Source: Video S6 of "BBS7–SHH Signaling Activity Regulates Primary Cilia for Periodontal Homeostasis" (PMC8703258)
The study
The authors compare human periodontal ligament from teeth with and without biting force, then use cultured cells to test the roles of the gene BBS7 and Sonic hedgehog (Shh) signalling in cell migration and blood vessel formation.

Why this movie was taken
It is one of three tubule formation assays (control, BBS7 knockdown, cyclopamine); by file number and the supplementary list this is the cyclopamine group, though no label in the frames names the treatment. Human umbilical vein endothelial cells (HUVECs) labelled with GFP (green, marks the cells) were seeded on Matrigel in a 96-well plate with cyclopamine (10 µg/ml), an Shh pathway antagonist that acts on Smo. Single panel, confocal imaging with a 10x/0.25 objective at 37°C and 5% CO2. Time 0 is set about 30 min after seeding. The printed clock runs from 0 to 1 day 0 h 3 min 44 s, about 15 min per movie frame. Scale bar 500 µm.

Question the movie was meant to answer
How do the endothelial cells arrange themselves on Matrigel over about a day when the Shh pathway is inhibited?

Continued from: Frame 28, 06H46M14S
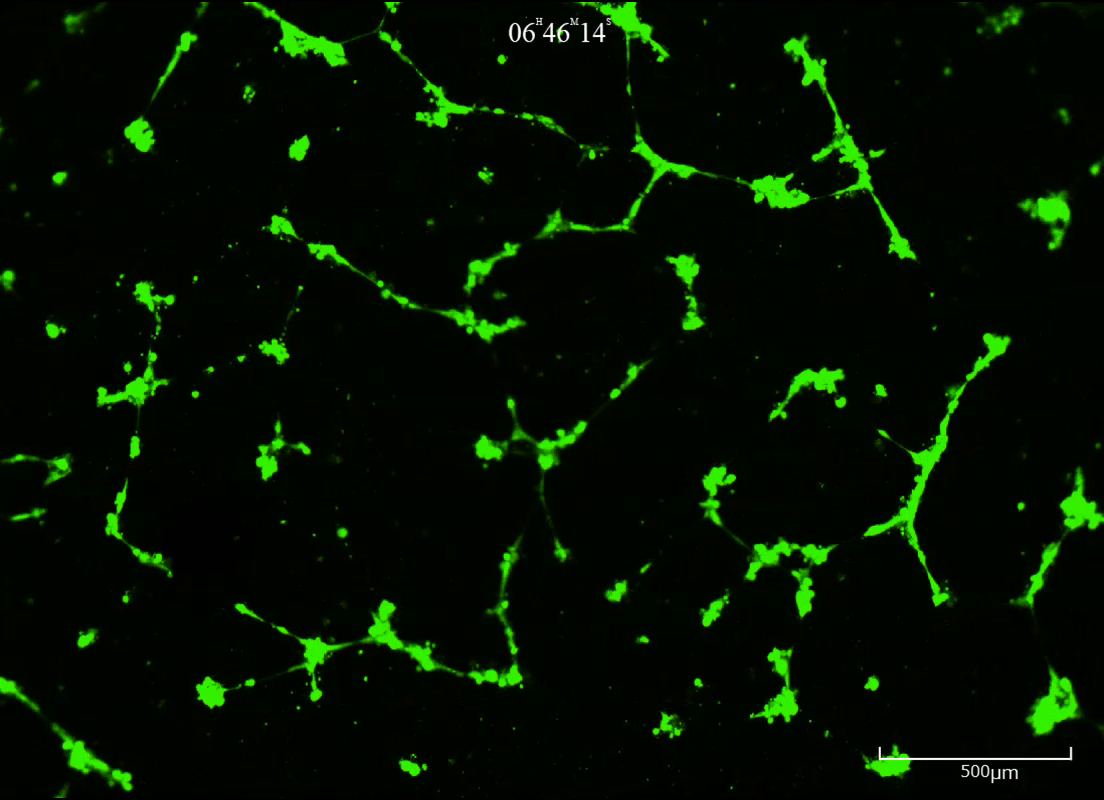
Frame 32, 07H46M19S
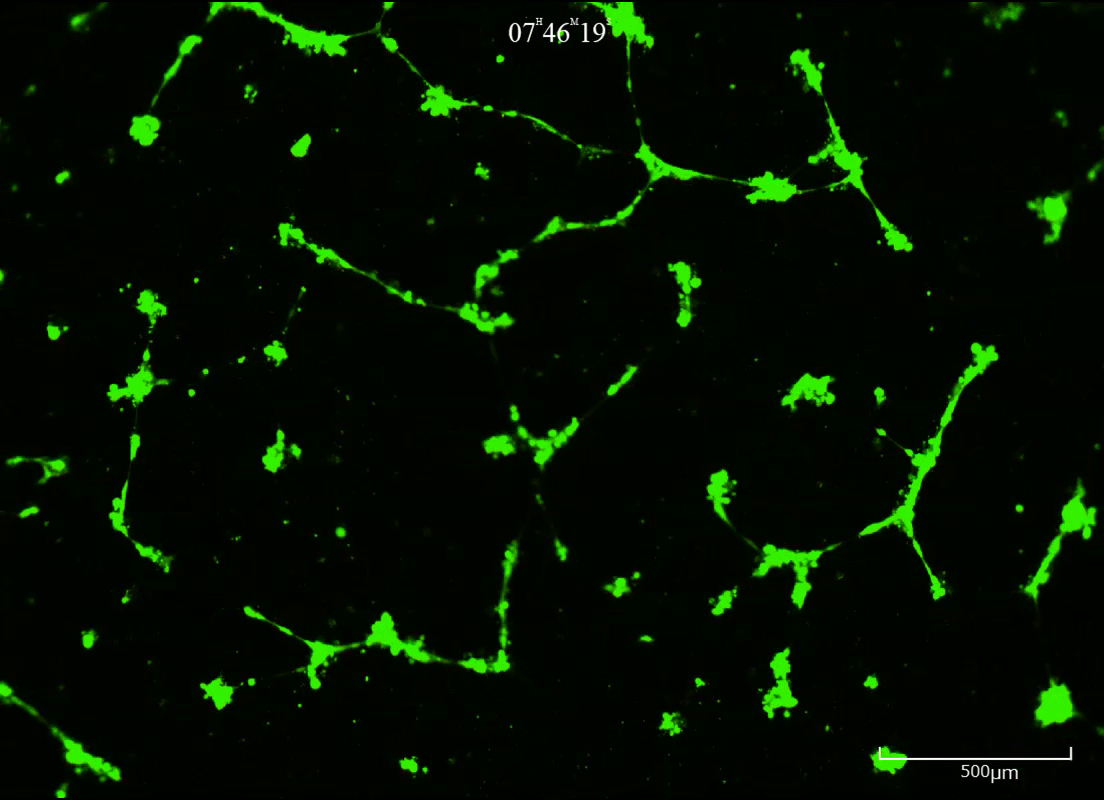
The endothelial cells are shifting from broad pruning to tightening the cords that survive, with contraction still dominant. The right column and upper-right cord draw their tips inward by roughly 20 to 40 µm, while nearby isolated cells hardly move, again favouring tension passed along joined cells. The lower central column straightens, the upper-centre strand loses its sharp corner, and the hooked clump left of the right column withdraws its tail and rounds up. Strong cadherin adhesion with little matrix grip would produce such compaction.

The central star shows how fragile single-cell links are: its lower process thins, has a gap and beads at about 7h30, then is spanned again by a faint thread at 7h46, so the small cell below is still held. The star's other thread, to the lower central column, also becomes barely traceable. Meanwhile its upper arm folds into the body, leaving a bead at the tip.

Repair continues over short gaps. The lower left column closes its recent break, and a faint thread appears between the star's upper tip and the cord above, perhaps a protrusion or a stretched remnant. Cells with Smo inhibited thus keep some connecting ability, but without closing large meshes.

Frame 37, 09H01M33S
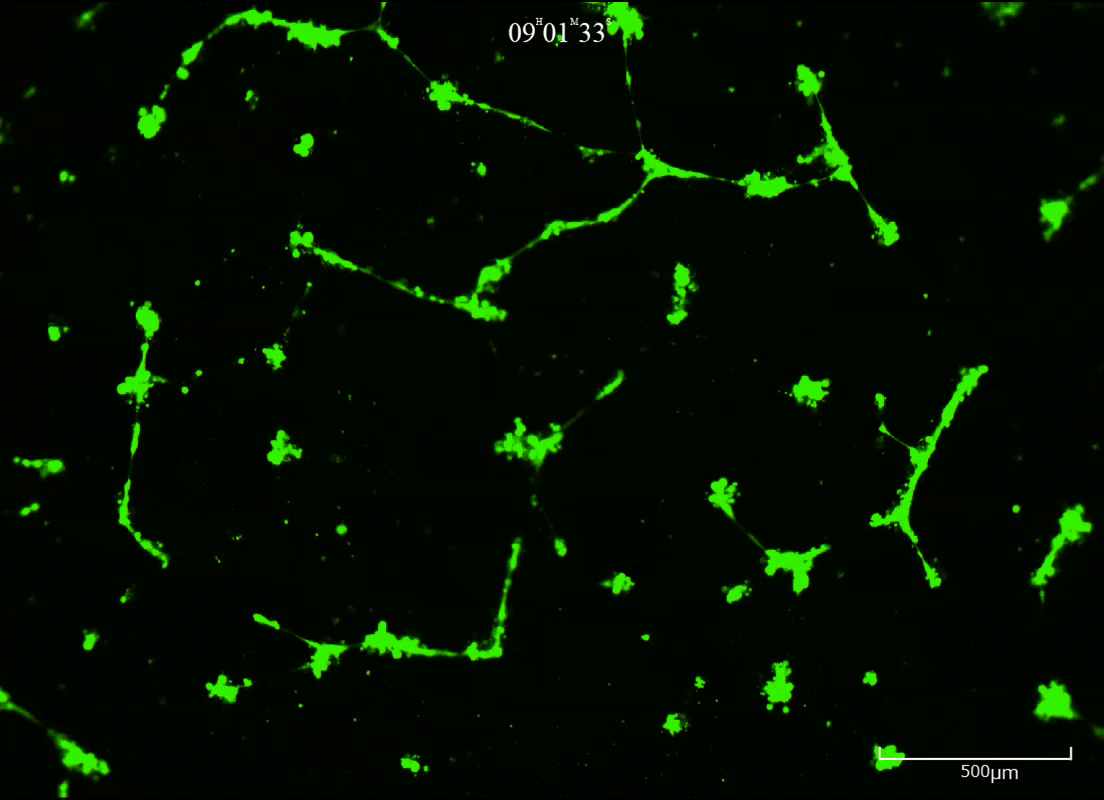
The endothelial cells have moved from tightening cords to breaking the network into separate islands, because tension now probably exceeds what single-cell bridges can hold. The bridge between the right column and the clump to its lower left parts by about 8h15. The freed arm then shortens over 45 minutes into a blunt stub, leaving a gap of roughly 100 µm. Such gradual recoil fits active actomyosin retraction better than purely elastic snapping. The last thread between the central star and the lower central column is gone by about 8h00, the upper-centre strand parts near its junction, and the upper-left arc opens above its end clump.

Cords continue to shorten: the upper-right cord's upper tip draws in by about 40 µm and the right column's by about 60 µm. The central star absorbs its neighbouring clump and folded arm, so the faint thread above it did not mature into a cord.

Protrusion persists locally, as the right column's side process becomes a clearer link to its small neighbour. In the study's own control, meshes are closed at this hour, but that well looks more densely seeded. The sparser BBS7-knockdown well is still building cords, so low density alone is a weak explanation for this fragmentation.

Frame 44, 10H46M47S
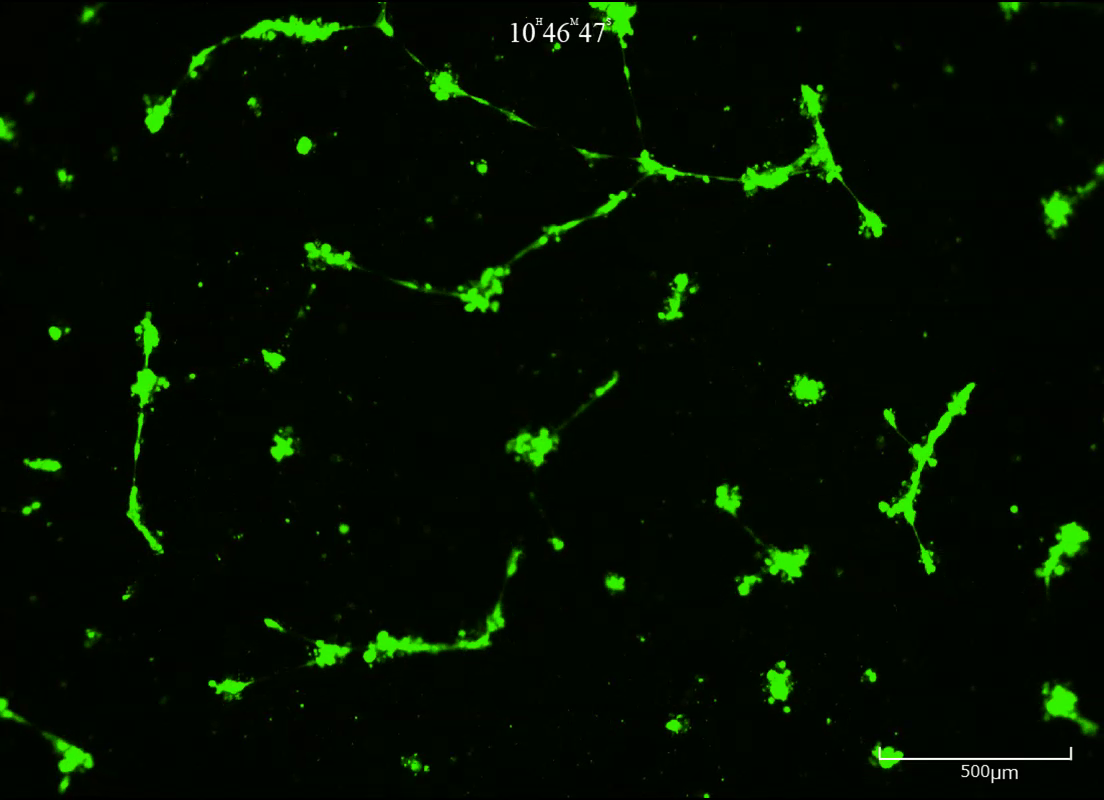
The endothelial cells are now pulling cords into beaded clumps, so tension that once built the network is dismantling its thin spans, although one important break is repaired. At about 10h00 the main junction parts completely from the strand running down to its left. By 10h30 to 10h45 a thin thread crosses that gap again, growing from the junction toward the strand, so cells with Smo inhibited can still rebuild a lost link when their partner lies close. The star-shaped node at the left end of the lower central cord separates from it and does not rejoin.

Thick regions instead merge. In the upper-right cord, two clumps joined by a fine beaded link become one curved cord as its upper and lower tips draw in by roughly 50 µm. The right column also shortens from both ends and tows its small side neighbour inward, while an isolated round cell nearby stays put. That neighbour's link therefore bears load, yet builds no new branch.

Many clumps become lobed and round. Their cells are probably losing matrix grip while keeping cadherin contacts, though stress or early death could also cause blebbing. Some protrusion continues: a small lower-left clump elongates toward the detached node, with a faint thread between them.

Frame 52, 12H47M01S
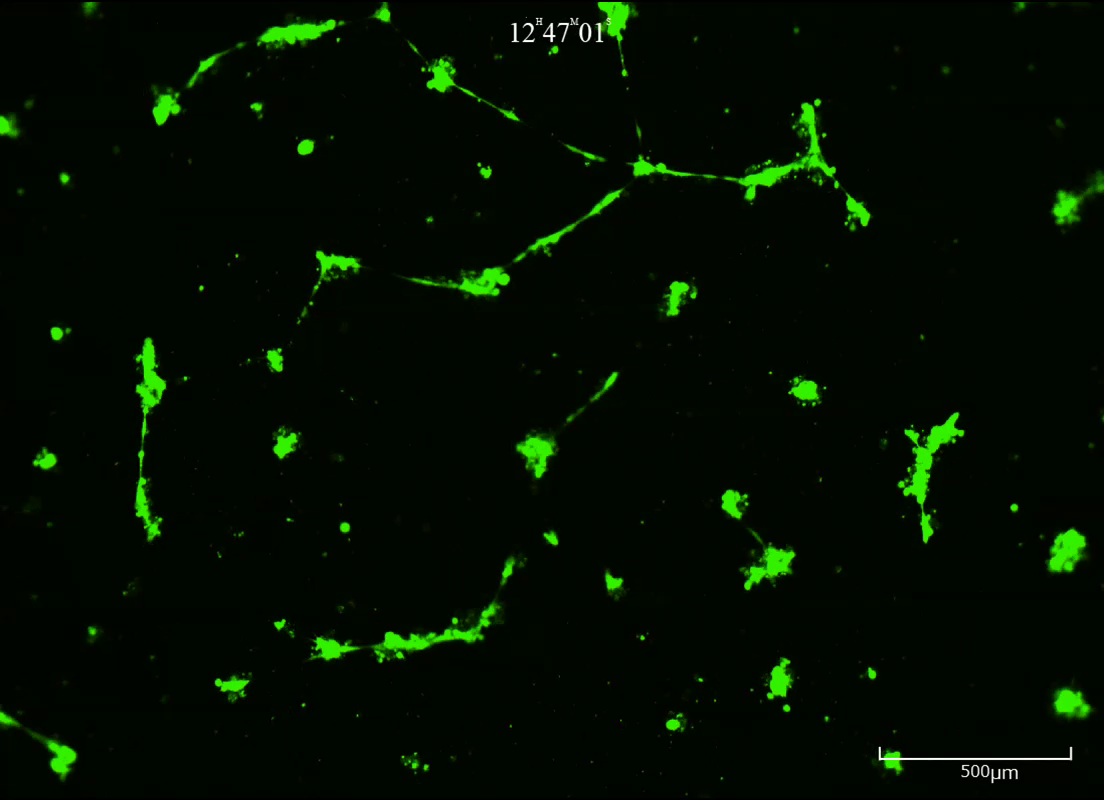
The endothelial cells are now folding the remaining cords into short, compact islands, because contraction within cell groups still outweighs their anchorage to the gel. The right column shortens by roughly 90 µm at its upper end and 70 µm at its lower end and has almost absorbed its side neighbour by about 12h30, while a nearby round cell stays put. That neighbour's link therefore served as a tow line. In the left column, the two upper clumps merge and the lower hook straightens.

The main junction loses some arms and keeps others. Its left strand parts from it by about 11h15, and the thread to the clump above thins away from it. The thread to the lower-left strand, however, persists and pulls straight. The lower central cord also regains a continuous link to its left clump, and the clump left of centre extends a clearer process toward the small cell below. Cells with Smo inhibited thus still reconnect, but only over short gaps.

The right column is now studded with small round projections. Blebbing under high cortical tension would fit, as would early death; GFP alone cannot separate them.

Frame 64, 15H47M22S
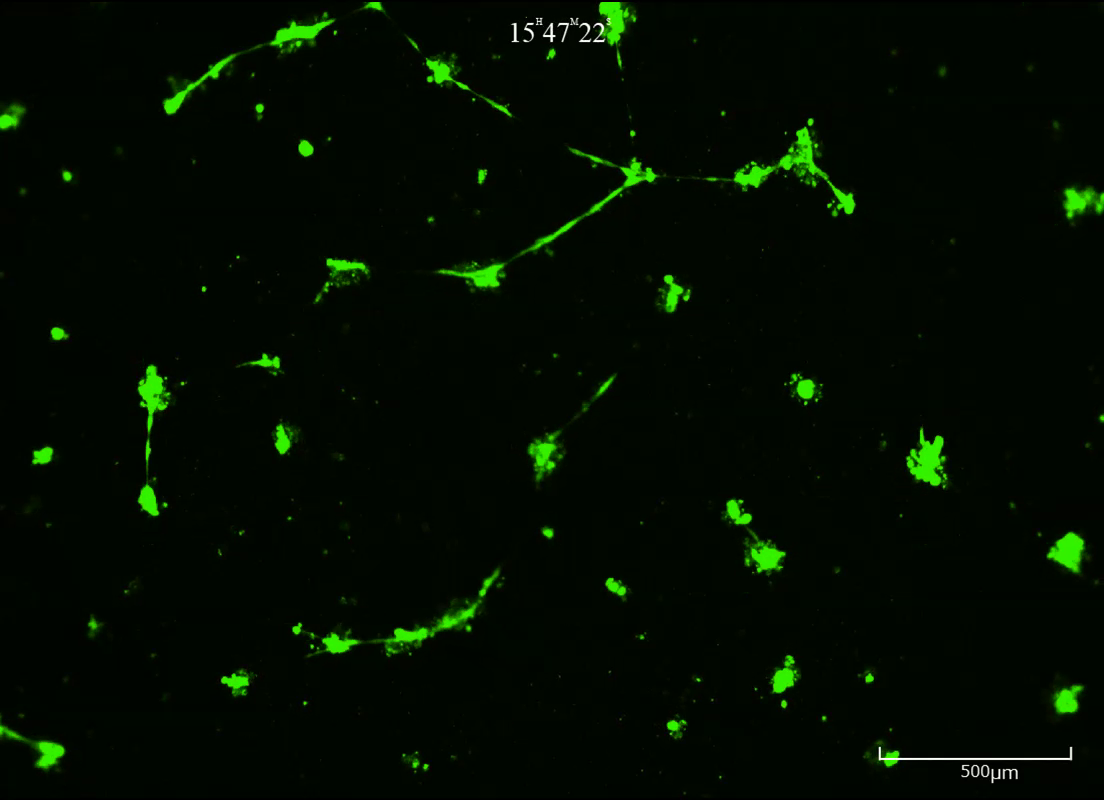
The endothelial cells are still collapsing their cords into islands, but the pace is slowing and some single cells are now being lost. The right column shrinks from about 330 to 150 µm, mostly by 14h47; afterwards its clump barely shortens and puts out one short spike. The left column also shortens, by roughly 70 µm at each end. Once cells are piled together, actomyosin tension probably has little left to pull in.

The round cell beside the right column, which stayed put through the collapse, nearly vanishes by about 15h17, and another isolated round cell below the left-centre clumps also disappears. Lysis with GFP leakage would explain this, though detachment could too.

Short links still recover: the main junction regains its left strand, and the upper-right cord rejoins its lower clump. Its long right-hand bridge, however, thins to a thread. The process left of centre retracts while the small cell below extends sideways, so the reach noted earlier failed. Cyclopamine's share in this loss remains unresolved without the control.

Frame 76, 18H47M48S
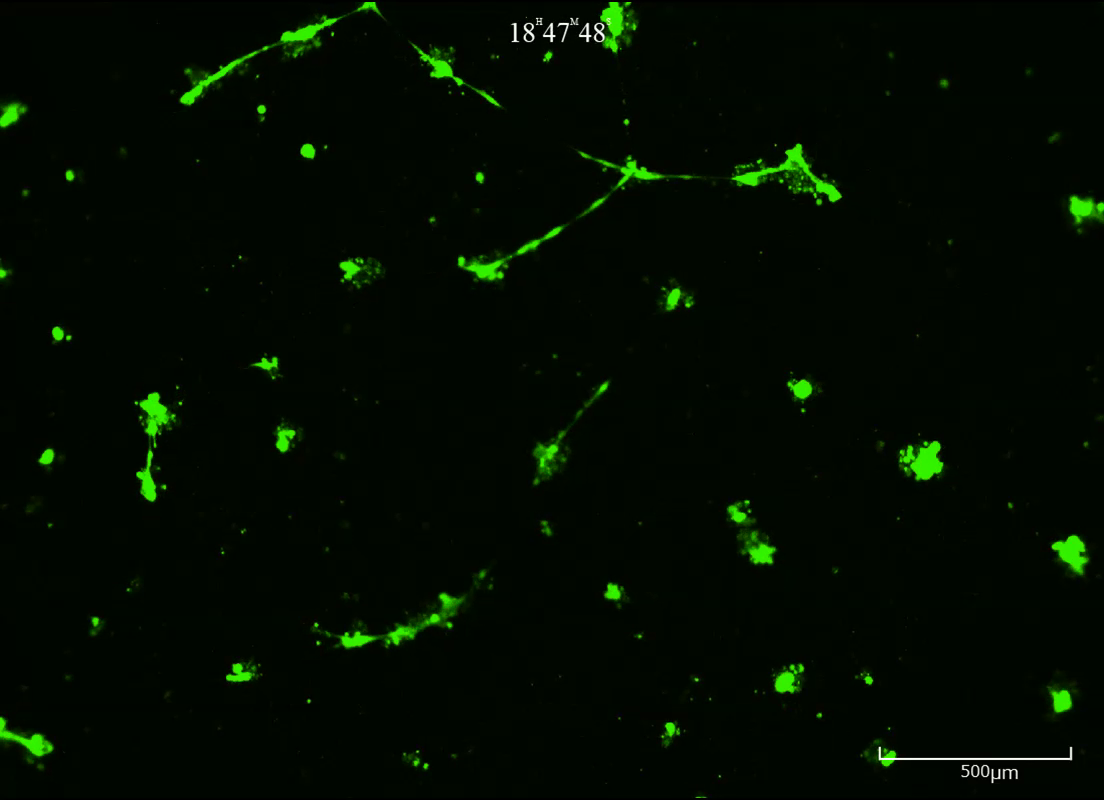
The endothelial cells are still contracting, but more slowly, and damage to single cells and thin cord ends now accounts for much of the change. The left column loses roughly 110 µm in 3 hours, against about 130 µm before, while its thin middle holds. The clump left from the right column withdraws its spike by about 17h17 and rounds up among loose beads, so that protrusion led nowhere. The main junction's lower-left strand pulls in its free process at 17h47 to 18h17.

The small cell below the central star elongates and stays bright until 17h33, then loses about half its GFP signal by 17h48 and is left as two dim lobes. So abrupt a loss suggests a damaged membrane or a shed fragment rather than slow retraction. The lower central cord's upper tip also dims and becomes beaded. Apoptosis would fit, perhaps helped by lost matrix contact, but GFP cannot confirm it.

The junction's right-hand bridge, earlier a thread, looks more continuous, so tensioned links between anchored nodes can survive. The thread from the top clump parts. No new long cord forms.

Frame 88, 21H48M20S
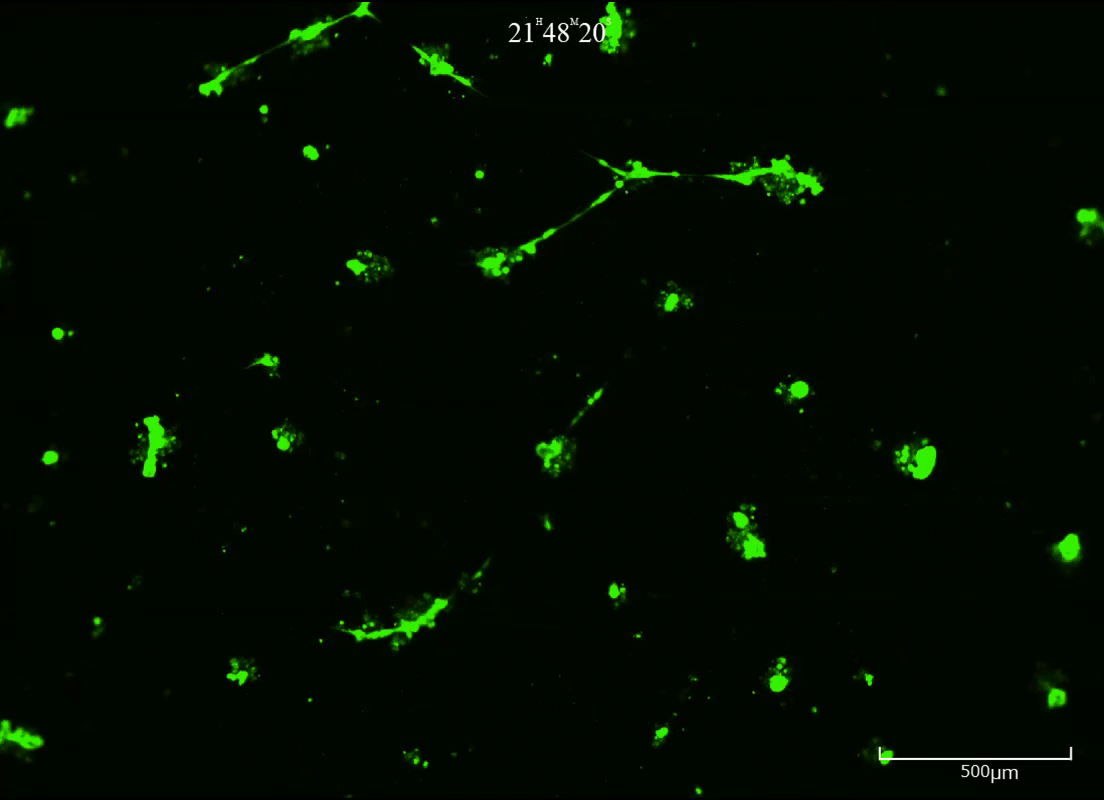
The endothelial cells are still contracting, and the last thin cords are turning into solid clumps. The left column shortens from about 280 to 160 µm, and its two clumps draw together until the thin middle becomes a thick neck by about 20h48. That is slightly faster than in the previous interval, so slowing is not uniform. At the main junction, the angular right-hand clump flattens and the lower-left clump is pulled inward by roughly 50 µm, yet the right-hand bridge holds. Tension is probably still transmitted through surviving cadherin contacts.

Weak extensions are left behind. The central star rounds up and its beaded upper arm separates by 21h48, while a gap isolates the lower central cord's upper tip. An isolated round cell at the upper left loses most of its signal between 20h18 and 20h48 and leaves a faint remnant in place, which favours leakage of GFP through a ruptured membrane over detachment.

One small cell left of centre retracts its process by about 20h18, then extends another, so some Smo-inhibited cells remain protrusive. The dimmed cell below the central star draws its lobes into a small, compact spindle with a bright core. It persists as a body, although GFP cannot show whether it is alive.

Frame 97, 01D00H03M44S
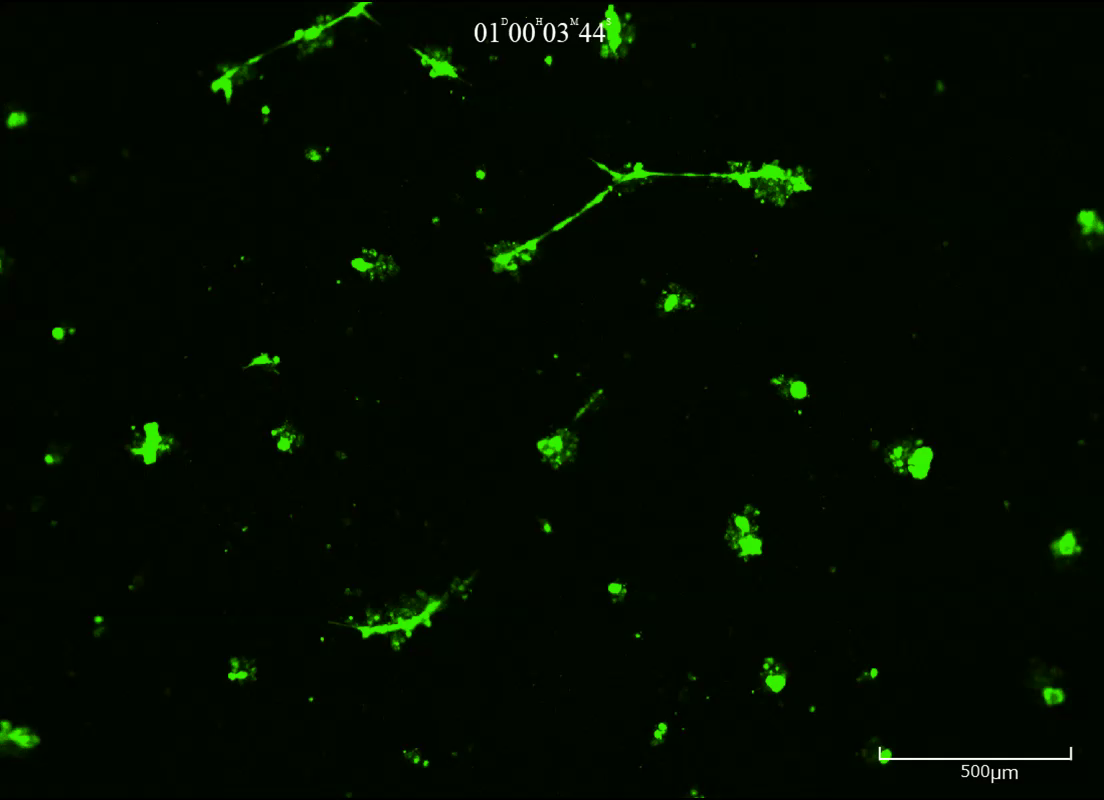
The endothelial cells end the day still contracting, mostly as separate islands with no closed meshes. The left column shortens from about 160 to 110 µm and becomes a compact, cross-shaped clump. At the main junction, both outer clumps draw inward, the lower-left by roughly 35 µm and the right by about 30 µm, while the bridges stay continuous. Surviving cell-cell contacts therefore probably still carry actomyosin tension a day after plating.

Single cells and detached pieces keep failing. One round cell below the upper-left arc shrinks to fragments by about 22h33, another beside the left column dwindles abruptly between 23h18 and 23h33, and the star's severed arm dims. Their remnants stay in place, so death with GFP leakage fits better than detachment. The upper-left arc's end clump sends out a short spur by about 23h03, so protrusion persists without rebuilding links.

With Smo inhibited, cells thus began a network but did not keep it. In the same study, control cells still hold closed meshes at this age, and so does the sparser BBS7-knockdown well in places. Untreated Matrigel networks usually become unstable only after about 24 h (PMC9600603). Early loss is therefore more than normal ageing, though Smo inhibition and drug toxicity are not separated.

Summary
Endothelial cells on Matrigel probably build cords by gripping the gel through integrins, joining neighbours through cadherins and pulling with actomyosin. The movie shows shape and movement, not these molecules. At 0 h the GFP-labelled cells were round and scattered, and by 0h30 they were gathering locally. Between about 1h and 1h45 they elongated and linked into chains, and from 2h15 to 4h30 they joined longer cords and closed a few meshes. Even then, losses accompanied repairs, so the network stayed incomplete. From about 5h contraction dominated: thin bridges parted, meshes opened and small loops filled in. Between 9h and 16h cords shortened into islands, though the main junction regained lost strands, and the right column fell from about 350 to 150 µm between 12h47 and 15h47. Later change was mostly slower, with the left column still compacting and some isolated cells losing their GFP. The area covered by bright cells fell from about 10% near 2 h to 2.4% at 24 h, when mostly compact clumps remained, with a few bridges and no closed meshes.

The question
With Shh signalling presumably inhibited, the cells assemble a partial, short-lived network and then retract into separate islands. The movie answers the descriptive question clearly: 0h00 shows scattered cells, 3h45 an open network with a few meshes, 6h46 pruned cords, 12h47 fragmentation and 24h03 mostly isolated clumps. The companion movies make the loss unusual. Control cells form thick cords with closed meshes that last to 24 h and, thinned, to about 46 h, but they look more densely seeded and are already partly organised at their first frame. BBS7-knockdown cells, sparser than these, spread later yet still hold cords and some meshes at 24 h. Low density and normal ageing are therefore weak explanations for collapse, whereas spreading and early cord formation were not abolished by the drug. The link to Shh is still indirect: one well per condition is shown and no frame reports Smo or Gli activity. The dose is about 24 µM, above the 2.5 to 10 µM that reduced Shh-driven HUVEC tube length in co-culture (PMC2684749), so toxicity could contribute.

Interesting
First, cords with free ends collapsed, whereas bridges at the main junction lasted to 24 h, including the lower-left one that broke near 10h00 and was rebuilt by 10h47. Anchorage at both ends may help, but it is not enough, because the bridge from the right column to its neighbouring clump parted at 8h15. I am moderately sure of the pattern, less of the cause. Cutting one end by laser and imaging VE-cadherin and myosin would test it.

Second, nearby round cells stayed put while the right column collapsed. Force therefore probably travels through joined cells more than through wholesale gel shrinkage, although round cells might grip the gel poorly. I am fairly confident; beads in the gel and blebbistatin would test this.

Third, many late clumps carry a halo of small GFP-positive bodies (24h03), and several round cells lost most of their signal within one or two frames, leaving faint remnants in place. That favours membrane rupture over detachment. Blebbing, apoptosis or loosely attached cells could explain the halo, and cyclopamine toxicity is possible. I am unsure which. Annexin V, a caspase reporter and a membrane dye, with density-matched vehicle controls and a Smo agonist rescue, would help separate these.

